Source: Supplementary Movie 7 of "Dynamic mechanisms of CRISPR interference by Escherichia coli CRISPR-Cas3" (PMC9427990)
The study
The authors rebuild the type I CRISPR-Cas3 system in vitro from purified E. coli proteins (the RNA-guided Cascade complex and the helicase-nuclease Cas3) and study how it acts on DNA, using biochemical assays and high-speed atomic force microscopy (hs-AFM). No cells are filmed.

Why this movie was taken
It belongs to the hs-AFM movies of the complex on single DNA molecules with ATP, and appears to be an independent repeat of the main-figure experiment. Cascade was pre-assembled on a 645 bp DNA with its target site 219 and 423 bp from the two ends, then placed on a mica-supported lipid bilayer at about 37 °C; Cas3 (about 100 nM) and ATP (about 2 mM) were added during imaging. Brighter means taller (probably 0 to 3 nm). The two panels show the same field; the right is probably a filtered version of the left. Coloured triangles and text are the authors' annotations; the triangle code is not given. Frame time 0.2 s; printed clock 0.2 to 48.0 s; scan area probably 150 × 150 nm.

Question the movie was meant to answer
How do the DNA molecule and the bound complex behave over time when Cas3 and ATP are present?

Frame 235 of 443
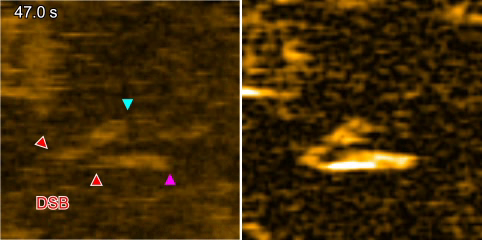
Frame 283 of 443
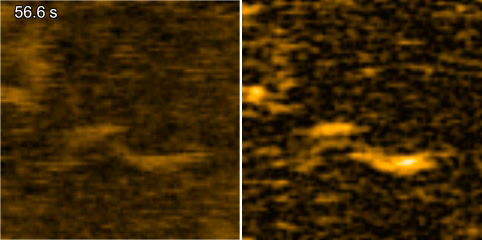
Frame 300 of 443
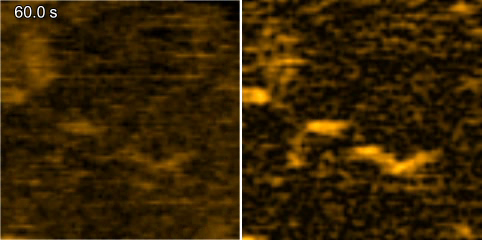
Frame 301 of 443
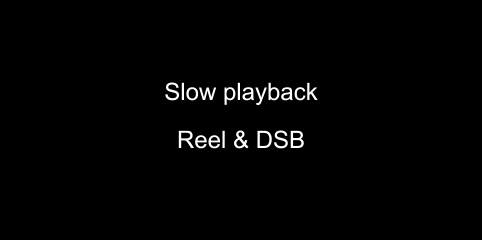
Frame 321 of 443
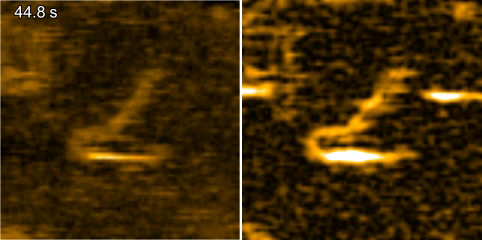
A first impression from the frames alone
The two pieces stay neighbours for 12 s and a very low thread may still link them. Seen: after the marked break the pieces shift but never diffuse away. In several scans (about frames 260-264, 275 and 283) a faint, low line leaves the shorter piece's outer end and curves toward the other piece. At frame 300 the tail is visible but does not reach across. Known: Cas3 first nicks and degrades one strand, leaving single-stranded DNA. Inference: the visible break could be a single-strand gap, with a thin strand acting as a flexible tether. Two free duplexes held by the bilayer would look similar.

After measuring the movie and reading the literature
Cut DNA shows faint tail, no visible link
In one filmed event, two pieces of DNA cut by CRISPR-Cas3 stay close for 12 seconds and one cut end carries a faint low tail, but the signal in the gap is no stronger than blur from two separate DNA ends would give, so no link between the pieces is shown.

Cas3 nicks one strand, pulls in DNA and later cuts the other, so a single strand left at the break is plausible. Does this movie show one, and does it tie the products together? The answer rests on one molecule.

The test of a visible thread came out against it. Gap signal beats empty background in 10 of 12 averaged blocks, which alone would favour the first reader. But two ends lying close blur into each other. When I placed two unlinked duplex ends from the same movie at known gaps, they gave as much signal or more: 39-52 units at 5 nm, 12-37 at 12.5 nm and 2-28 at 20 nm. In the 10 blocks where the pieces are separate, none exceeds this. The filtered panel also mixes neighbouring scans. A dark gap does not exclude a strand, since a 30-nucleotide strand between duplexes could not be traced in liquid elsewhere.

The pieces do stay neighbours: centres 48-67 nm apart, drifting slowly from 53 to 62 nm. That needs no tether, because the lipid is chosen to hold DNA and an unjoined bystander in Movie 6 also stays near for about 24 s. Against this, the fragments' spacing varies less than the bystander's, 4.7 against 8.6 nm, though measured differently. Supplementary Fig. 19a shows another pair still near after about 13 s; in Movie 5 the pieces move apart.

The faint tail is real on average. In the raw panel its far part stands 17 units above background, where empty patches give -0.5 ± 3.7, and 45 of 58 scans exceed noise. It leaves the cut end by the authors' triangles. Its line median, 31, lies well below duplex, 64-71, and a duplex tip before the break, 68; but an edge patch on the same rows reaches 25, so single lines are weak evidence. A single-stranded or partly unwound end fits; so does a mobile duplex end. Nothing here separates them. By eye, neither of the two comparable movies shows such a tail. Leftover protein is also open: post-break maxima reach 195 units against 190 at the complex before.

The likeliest account, about 70%, is two unlinked products held by the surface, with a ragged or mobile cut end. A single-strand tether is about 12-15%. Nearest published results are the source paper, which shows breaks and nearby products, and the nanoring study of duplexes joined by a single strand. What remains new is one low tail at one cut end: a weak lead, which a height standard or single-strand-binding protein would test.

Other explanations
Link state (sums with the 70% above): (A) single-strand tether, about 15%. For: Cas3 cuts the non-target strand first; tail is at the cut end; tight spacing; single strands can be untraceable in liquid, so a dark gap does not refute it. Against: no excess bridge signal in 10 of 10 non-fused blocks, Movie 5. (B) Fragments held by leftover protein, about 15%. My earlier statement that no bright body remains is withdrawn: post-break per-scan maxima are 102 median, 195 highest, against 125 and 190 at the complex before the break; the post-break search area was larger, so this does not prove protein either.
Identity of the tail (separate question): single-stranded or partly unwound end about 45%; mobile or weakly held duplex about 40%; protein remnant about 10%; artefact about 5%. A low-height fit (0.7 of duplex on 55% of lines, KS 0.08) beats full-height presence/absence (KS 0.14), but it has an extra parameter, lines are not independent, and 14% of lines exceed 60 units. Position scatter (2.4-3.4 against 2.1-2.5 px) is inflated by noise and not evidence.

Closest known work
Nearest: PMC9427990 (source, opened): same system, nicking, reeling, break, products staying near in Suppl. Fig. 19a; no mention of a tail in passages read. PMC9655958 (opened by passages): duplexes joined by a 30-nt single strand; in liquid the strand path could not be traced, mean spacing 9.6 nm (linear) and 11.1 nm (ring); same: gap between two duplexes; differs: designed joint, no enzyme. PMC5681550 (opened by passages): hs-AFM of Cas9 cutting and product release; differs: no Cas3. Left as new: one low tail at one Cas3-cut end. Work on single-strand products of Cas3 in bulk was searched for and not found; the search covers only part of the literature.

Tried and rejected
Empty-patch null for the bridge: too easy, replaced by unlinked duplex tips. That null is itself imperfect: its gap lies along the fast scan axis, where blur is greatest, so it may hide a weak link. A real matched pair from Movie 6 failed: its points lie too far apart or miss the DNA. Full-row flattening hid the tail, replaced in a check. Closeness as a tether test: rejected after the bystander control. Contour lengths (27-57 and 65-98 nm) varied too much for a mass balance. Display units are not nanometres.

